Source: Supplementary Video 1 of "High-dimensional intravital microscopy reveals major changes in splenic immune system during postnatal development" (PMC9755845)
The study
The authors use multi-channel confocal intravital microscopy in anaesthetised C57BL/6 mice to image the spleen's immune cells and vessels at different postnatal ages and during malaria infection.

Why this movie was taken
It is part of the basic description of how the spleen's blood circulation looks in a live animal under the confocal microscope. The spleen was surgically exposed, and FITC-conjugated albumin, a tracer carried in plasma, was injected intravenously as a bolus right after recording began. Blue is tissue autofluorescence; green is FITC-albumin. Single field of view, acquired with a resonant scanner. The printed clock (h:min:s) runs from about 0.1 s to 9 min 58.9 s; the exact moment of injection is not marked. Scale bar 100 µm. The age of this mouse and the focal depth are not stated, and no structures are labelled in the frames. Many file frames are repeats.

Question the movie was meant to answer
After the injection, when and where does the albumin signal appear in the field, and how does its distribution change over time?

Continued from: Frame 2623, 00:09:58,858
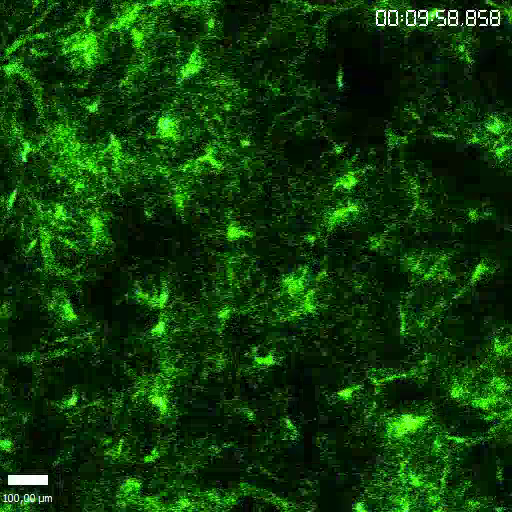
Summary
The mouse spleen delivers plasma through fine arterial branches that release their blood into the red pulp and marginal zone (PMC7237890), where it percolates through cords before draining. Here FITC-albumin was absent at 20.8 s, outlined a few channels by 21.9 s and filled many scattered Y-shaped branches and tufts by 23.1 s. By 48 s these formed bright, mostly separate islands covering about a fifth of the field and lying apart from the autofluorescent patches. Tracer then spread into the tissue between them, reaching roughly 60% of the field by 4:33, while the early channels stayed level from about 2:16.

FITC also rose smoothly at autofluorescent sites that had almost none at 48 s, levelling off near seven minutes. From about 4:40 the early islands faded, some by half or more by 9:58. The late pattern therefore resembles the original autofluorescence more than the first plasma pattern. Some tracer-poor areas never visibly filled.

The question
Albumin first appears between 20.8 and 21.9 s, in discrete branched channels across the field, most of which are filled by 23.1 s. Early filling strengthens and widens these sites (to 1:04). FITC then extends unevenly into intervening tissue and the autofluorescent sites (compare 0:48, 2:16 and 4:33). Later the early islands fade while compact sites matching the initial autofluorescence stay bright (compare 4:33 with 9:58).

The movie answers field-level timing, first sites and the direction of redistribution. It measures the rates only partly: signal level falls field-wide at 94–98 s, grain rises abruptly at 8:46, and depth may drift. It cannot give injection-to-arrival time, because injection is unmarked, or separate cord filling from leakage, sinus filling or cellular uptake, because vessel and cell types are unlabelled.

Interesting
1. Albumin may accumulate in resident macrophages. Of 66 initially autofluorescent sites without FITC at 48 s, about half stood out from their surroundings by 5:54–7:10, against about 5% for displaced sites. Mouse red-pulp macrophages are intensely autofluorescent (PMC4585205). The overlap is convincing; uptake is only moderately likely, because slow plasma beside these cells could look the same. Gain exposing their own fluorescence is unlikely: their signal rose smoothly while the early channels stayed level. Light-induced fluorescence remains possible. Test with tracer-free illumination controls, F4/80 labelling and endocytosis inhibition.

2. Early islands probably exchange plasma faster than the late sites. The bright upper-centre patch holds its brightness from 2:16 to 4:33, then falls to about two fifths of it by 9:58, while the autofluorescent sites keep theirs. Bleaching alone should not spare one group, but focus or reduced flow could contribute; confidence is moderate. Repeat with z-stacks, a second tracer bolus and labelled red cells.

3. Tracer-poor areas may have little plasma access. The upper-right one, about 200 µm across, persists throughout. White pulp is possible, but dense stroma or unperfused cords could look similar; confidence is low. Label B cells, T cells and endothelium, and compare smaller tracers.

